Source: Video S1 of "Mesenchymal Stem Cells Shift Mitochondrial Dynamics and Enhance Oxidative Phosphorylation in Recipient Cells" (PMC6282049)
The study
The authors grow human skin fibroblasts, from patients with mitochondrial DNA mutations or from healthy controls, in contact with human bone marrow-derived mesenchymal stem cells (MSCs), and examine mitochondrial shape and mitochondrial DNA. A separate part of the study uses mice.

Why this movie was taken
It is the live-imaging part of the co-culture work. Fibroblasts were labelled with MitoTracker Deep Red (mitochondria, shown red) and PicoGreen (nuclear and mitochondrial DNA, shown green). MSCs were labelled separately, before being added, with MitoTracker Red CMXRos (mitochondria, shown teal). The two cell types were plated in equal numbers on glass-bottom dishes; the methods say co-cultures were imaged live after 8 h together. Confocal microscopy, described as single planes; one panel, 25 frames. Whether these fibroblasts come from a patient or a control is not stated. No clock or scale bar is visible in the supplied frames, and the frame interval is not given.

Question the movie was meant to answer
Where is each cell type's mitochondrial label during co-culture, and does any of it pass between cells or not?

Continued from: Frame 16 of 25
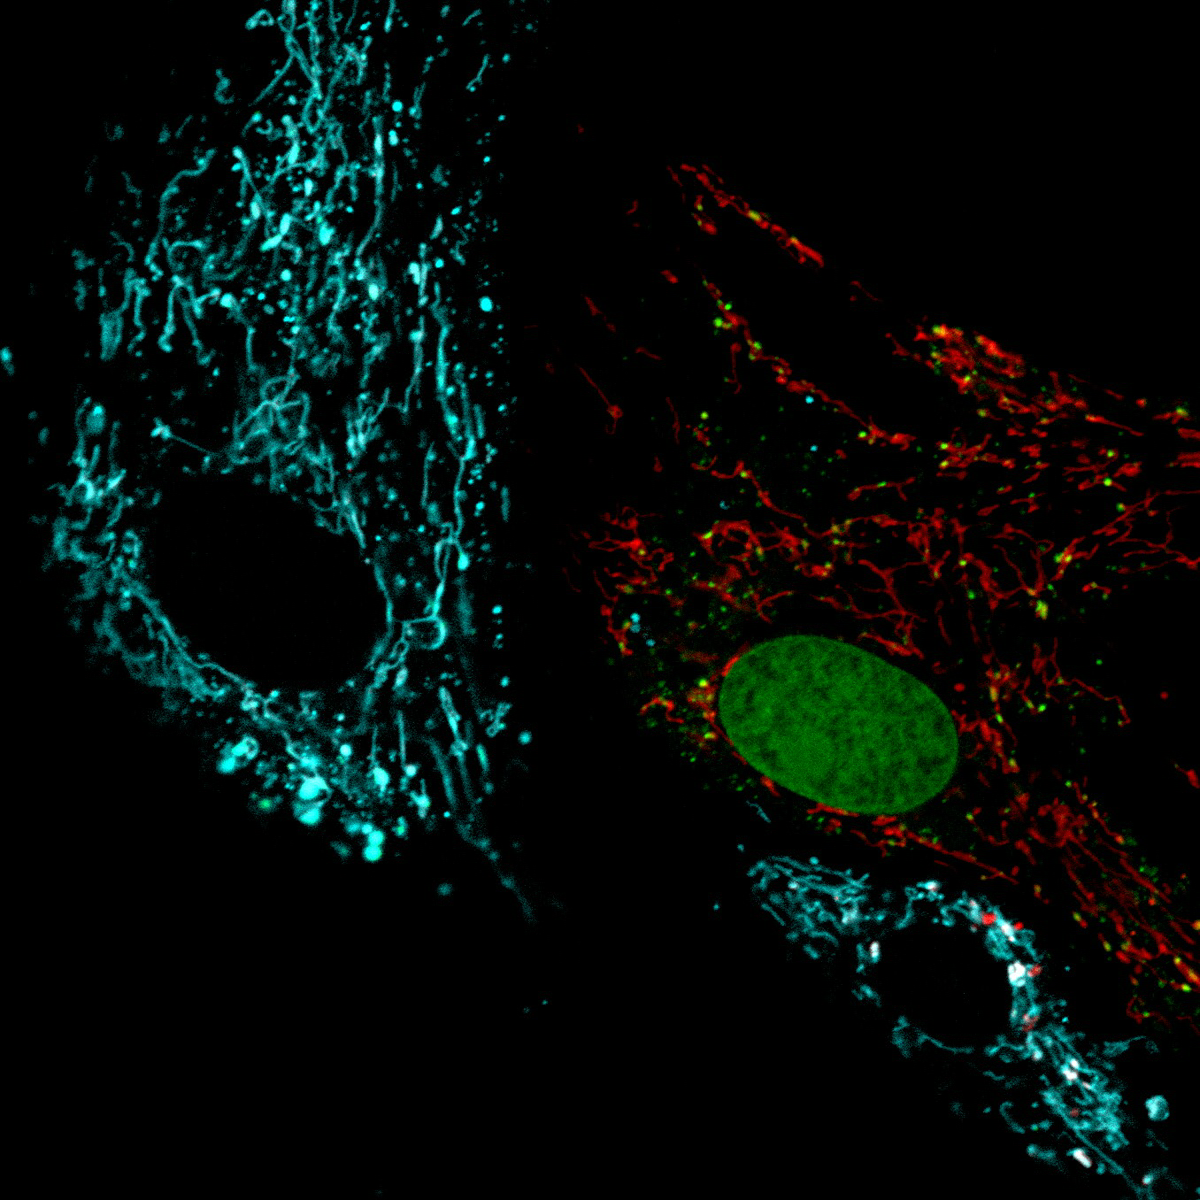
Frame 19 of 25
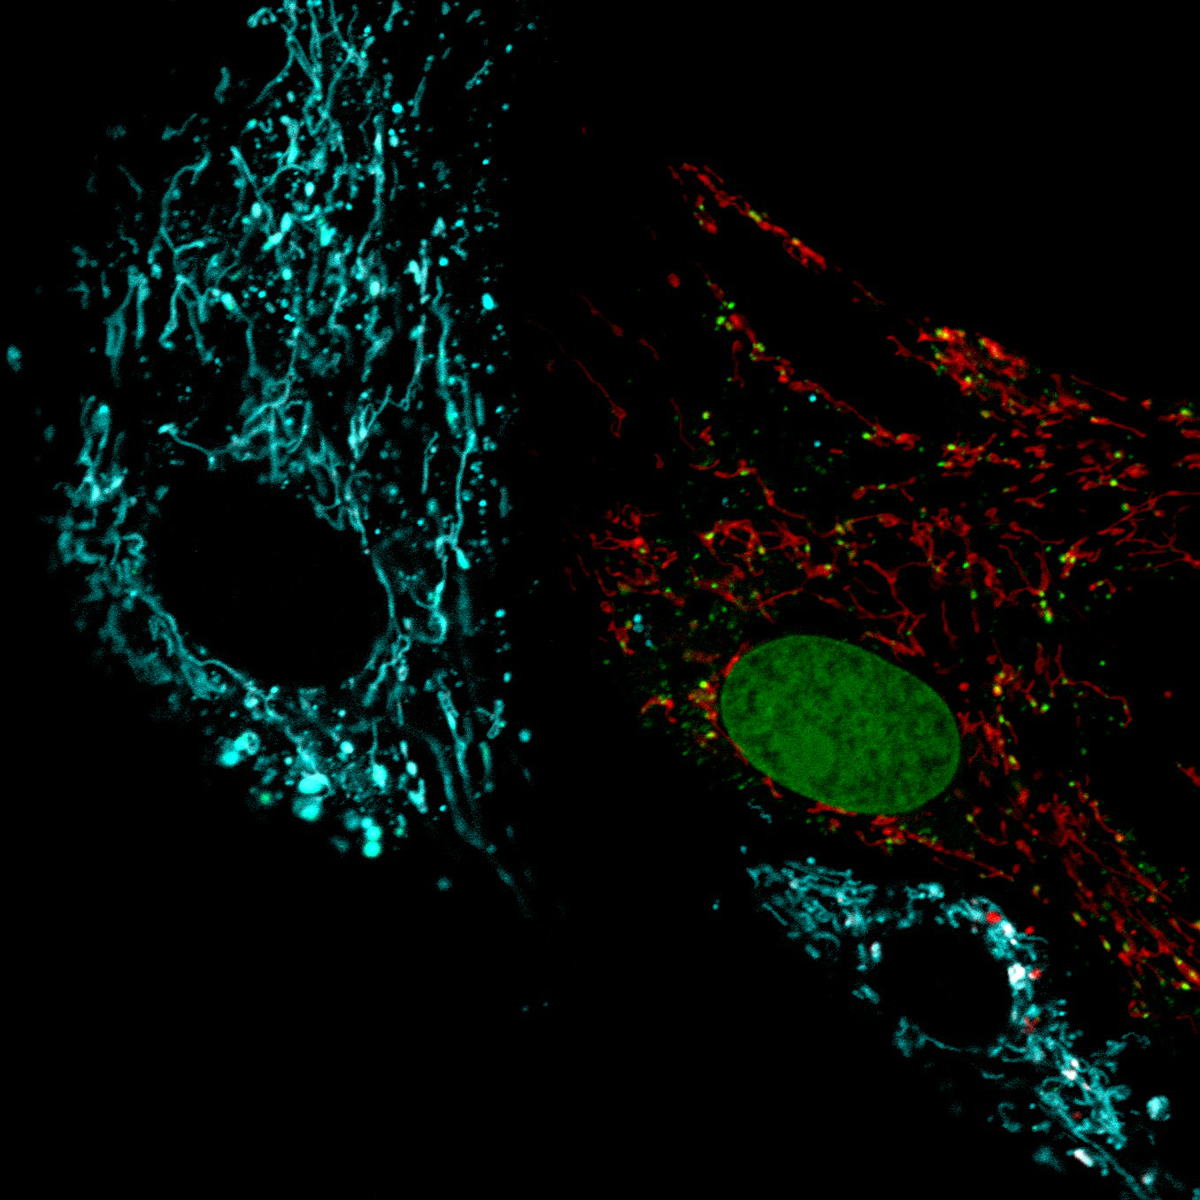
The large MSC lets go of the side contact it had just made. The bridge from the looped tubule to the one hugging the nucleus thins, then parts, leaving a short free arm on the loop. The loop's lower limb, a different part of the same mitochondrion, now points toward the small ring on the perinuclear tubule. So brief a bridge suggests tethering or touching without lasting fusion, or "kiss-and-run" fusion followed by fission, which is known from other cells (PMC3359327). A slip out of focus could also end it.

Above the nucleus, the branched mitochondrion now joins the perinuclear tangle more clearly, and its straight arm relaxes into a thicker curve, probably as motor tension eases and membrane flows back in.

The fibroblast stretches a faint, thin Deep Red line from its branched margin mitochondrion toward the large MSC, and it ends just short of that cell's outermost CMXRos bodies. No label is seen to cross.

The smaller MSC still retains most Deep Red bodies beside its nucleus, but at least two that carry both dyes have dimmed sharply in Deep Red, one on the nuclear side opposite the main cluster and one toward the tail, while their CMXRos falls much less. The fibroblast network's Deep Red is almost unchanged, so uniform bleaching is not enough; local dye loss, degradation or focus are possible. The CMXRos specks remain, and the isolated filament at the fibroblast's edge bends from straight to wavy without travelling.

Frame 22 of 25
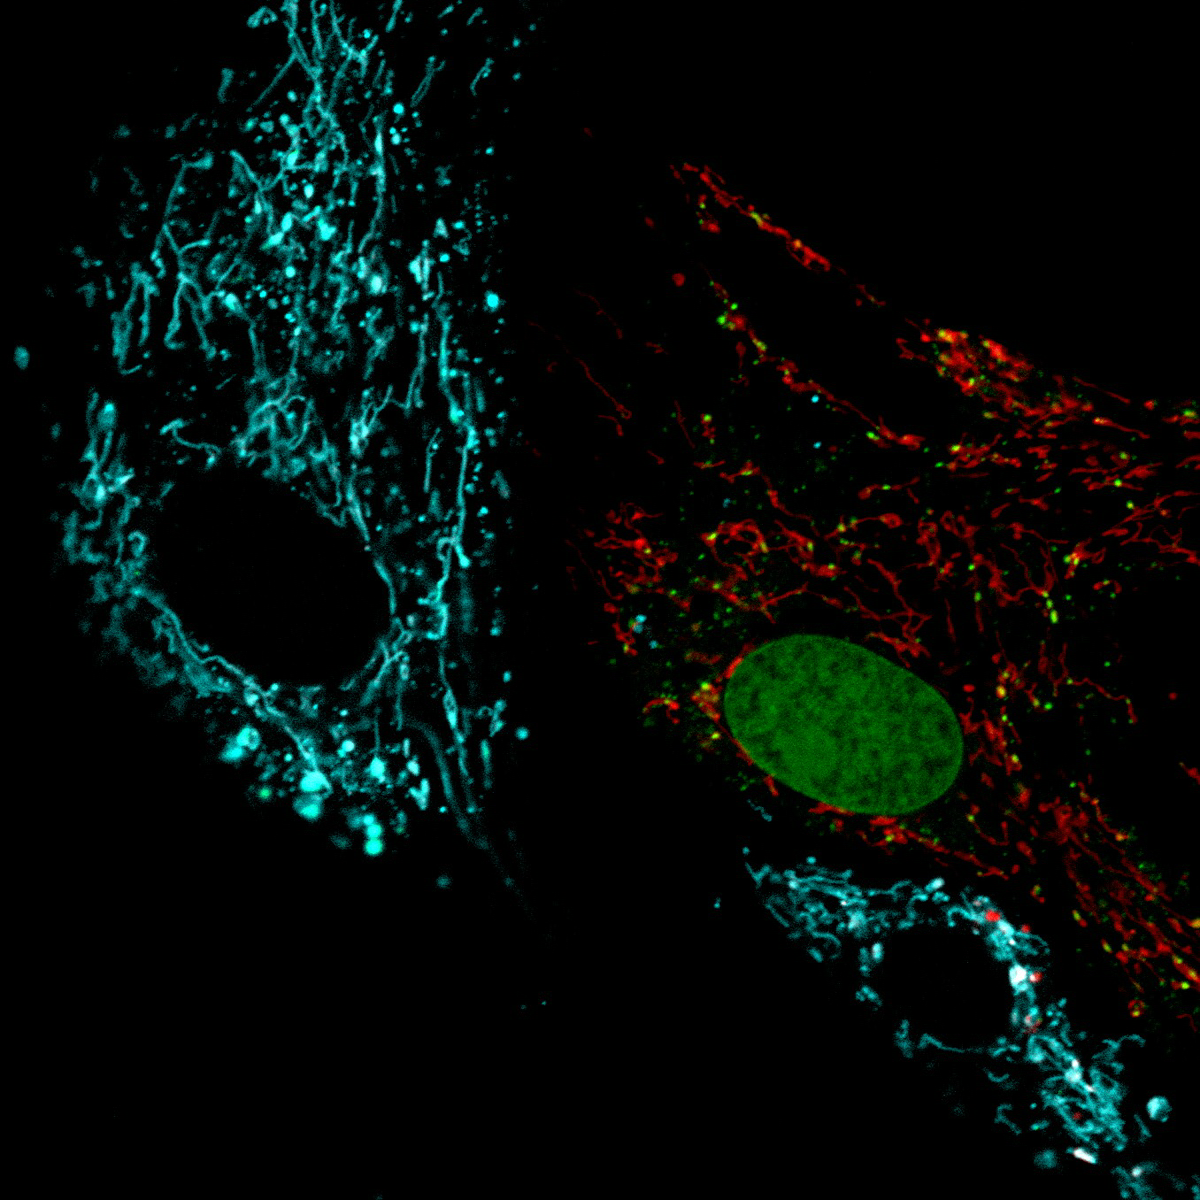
The large MSC begins to rebuild the mitochondrial strand it broke early on. From the lower piece, a thin CMXRos thread rises toward the loop, pulls back, and then reaches almost to the loop's lower corner, so the old gap is nearly closed. Motor pulling on a tip along a shared microtubule would bring the two ends together again; fusion itself is not shown.

The loop's lower limb meanwhile touches or nearly touches the small ring on the tubule hugging the nucleus. This is a different limb from the bridge that parted, which survives as a short free arm. Two separate arms of one mitochondrion have thus approached the same neighbour, as expected if a shared track or tether keeps them close.

Above the nucleus, the branched mitochondrion now appears to lose its link to the perinuclear tangle: its curved arm held on until the previous frame, then ends short of it. Fission or simple detachment could explain this, but only the latest frame shows the gap, so a small dip out of focus remains possible.

Exchange again shows no advance. The smaller MSC retains its main Deep Red bodies, although some bodies carrying both dyes keep losing Deep Red. The CMXRos specks stay in the fibroblast's territory, the wavy filament has not travelled, and the fibroblast's thin extension toward the large MSC still ends short of it.

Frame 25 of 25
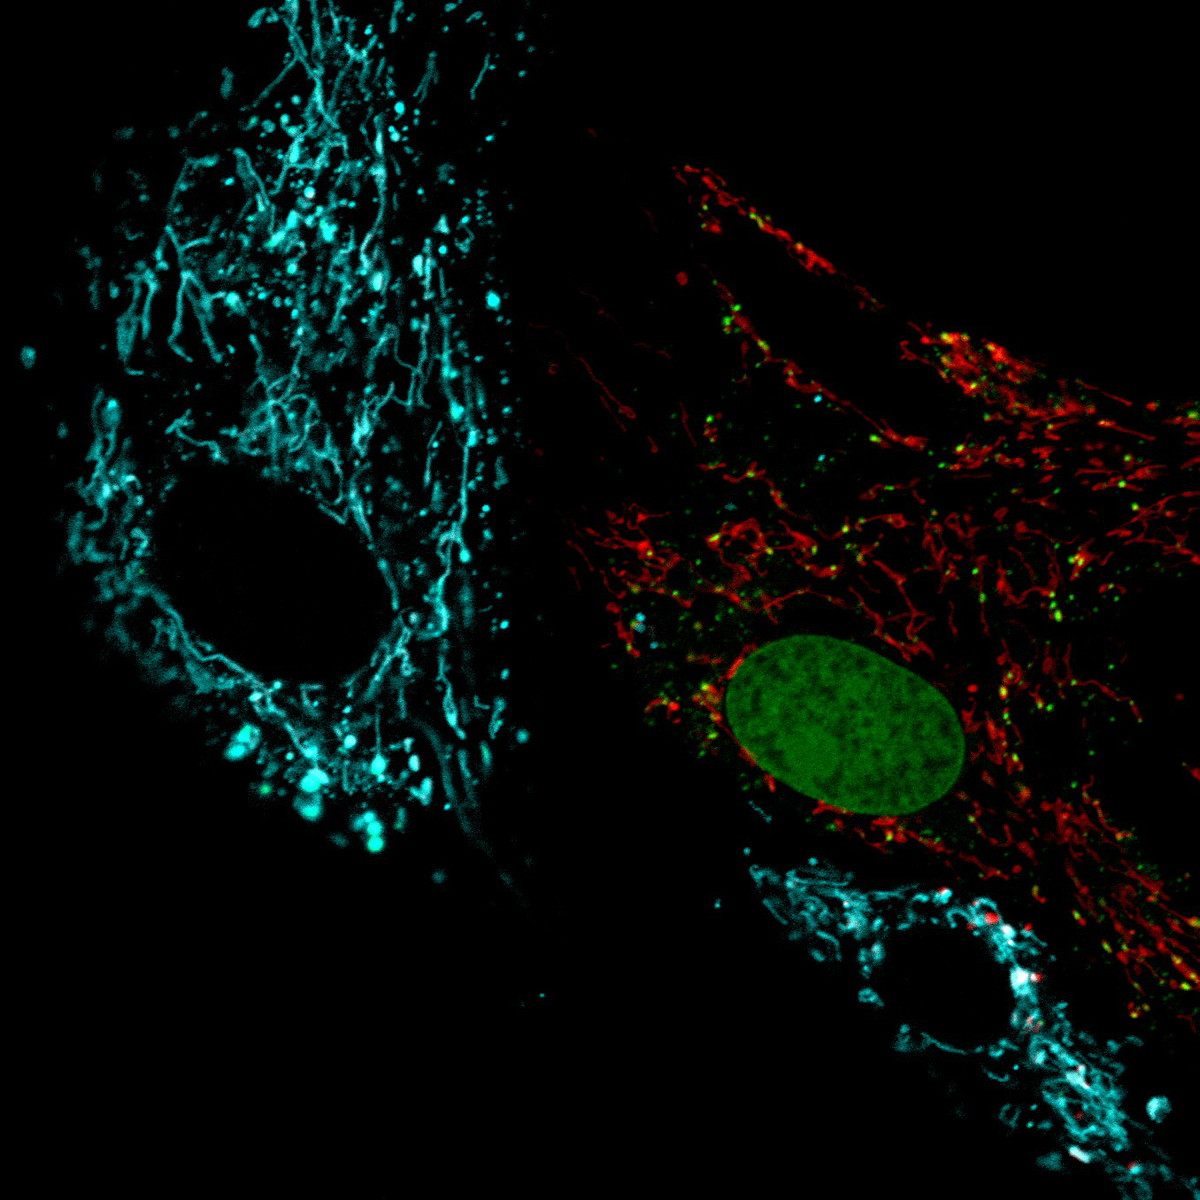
The large MSC ends the movie with its early break reconnected, at least for a time. The thin thread from the lower mitochondrial piece meets the loop for two frames, about as bright as the strand was before it broke, then weakens in the last frame. Fusion would restore the strand, but close contact or overlap would look the same. The loop's lower limb stays against or very near the small ring on the tubule hugging the nucleus, which supports tethering or a shared track.

Above the nucleus, the branched mitochondrion still ends short of the perinuclear tangle, and its free tip curls briefly into a ring before settling as a thick knob. The gap has now lasted several frames, so a real detachment is likelier than a momentary loss of focus. Toward the fibroblast, the thin side arm that a zigzag mitochondrion had been holding out bends into an elbow and seems to come away from its parent.

The smaller MSC keeps its main Deep Red bodies beside the nucleus, while the body on the opposite side has lost most of its Deep Red and keeps most of its CMXRos. The CMXRos specks stay in the fibroblast's territory, the isolated filament stays at its edge, and the fibroblast's thin Deep Red extension still stops short of the large MSC. The movie therefore shows label in both unexpected places and an early MSC-linked filament left at the fibroblast's edge, but captures no proven crossing; earlier exchange is possible, while dye leakage and overlap remain alternatives.

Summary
Each cell's mitochondrial network reflects a balance of fission, fusion and microtubule transport, and dyes loaded before co-culture mark its origin. No interval is given, so times are frame numbers. At frame 1, the fibroblast has Deep Red tubules dotted with PicoGreen puncta, while both MSCs carry CMXRos. A faint CMXRos thread links the smaller MSC to a filament at the fibroblast's edge in frames 1–3 and is lost at frame 4, leaving the filament there to the end. The large MSC remodels its own network. A tubule near its nucleus splits at frame 6, is bridged at frame 10 only, and reconnects by a thin thread at frames 23–24, weaker at 25. A side bridge from its upper piece to the tubule hugging the nucleus forms at frames 15–17 and parts by 18; another limb then rests near the same site. Above the nucleus, a branched mitochondrion extends an arm from frame 12, joins the perinuclear tangle clearly at frames 19–21, then ends short of it. The fibroblast also breaks a long margin tubule at frame 6 and later extends a thin Deep Red line toward the large MSC without reaching it, while most of its network stays filamentous. Deep Red bodies in the smaller MSC and CMXRos specks in the fibroblast's territory are present from first to last frame.

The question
The movie answers partly. Most label stays with its own cell type, but frames 1, 7, 13, 19 and 25 all show Deep Red bodies in the smaller MSC and a few CMXRos specks in the fibroblast's territory. This fits exchange in both directions before imaging began, with the Deep Red evidence more abundant. The nearest thing to an event is the MSC-linked filament separated at frames 3–4, but whether it lies inside the fibroblast is unresolved, so no crossing is proven and route and timing remain open. Dye leakage and overlapping cells are not excluded: in other co-cultures most recipients gained MitoTracker without the donor's tagged mitochondria (PMC10917768), and Deep Red also moved this way (PMC13030966). The large MSC itself shows weak Deep Red-channel signal over its whole network, about 0.23 of CMXRos in its bright bodies against 0.8 in the smaller MSC at frame 1, so bleed-through or leakage contributes but does not explain the smaller MSC's brightest bodies. The movie also cannot show that intact, working mitochondria or mtDNA moved.

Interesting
1. CMXRos specks away from the fibroblast's nucleus drift in the same direction and about as far as the fibroblast mitochondria around them, while the smaller MSC moves about a third as far as the fibroblast's nucleus and the large MSC moves in another direction. The brightest speck beside the nucleus moves less. Most specks are probably inside or attached to the fibroblast. Confidence is moderate; z-stacks with a fibroblast membrane marker would test it.

2. Some bodies in the smaller MSC lose Deep Red progressively from the first frames, not just late: one opposite the main cluster falls to about a quarter of its start while keeping about 80% of its CMXRos, yet others barely fade. Total Deep Red falls 6% in the fibroblast but 23–27% in both MSCs, so uniform bleaching is not enough. Other work found that MSCs degrade mitochondria they take up (PMC9953768), but dye loss, uneven bleaching or focus fit too. Confidence is moderate for the loss, low for its cause; LAMP1 labelling, lysosomal inhibition and genetically tagged fibroblast mitochondria would separate these.

3. About a quarter to a third of fibroblast PicoGreen puncta lie off visible Deep Red tubules throughout. The Deep Red-only bodies in the smaller MSC show no clear PicoGreen, although a few isolated PicoGreen puncta occur in both MSCs. The first could mean mtDNA in poorly stained or out-of-focus mitochondria, or lysosomes; the second, cargo without detectable DNA. Confidence is moderate for the pattern, low for its cause; TFAM and TOM20 staining, plus donor-specific mtDNA genotyping of sorted MSCs, would test it.

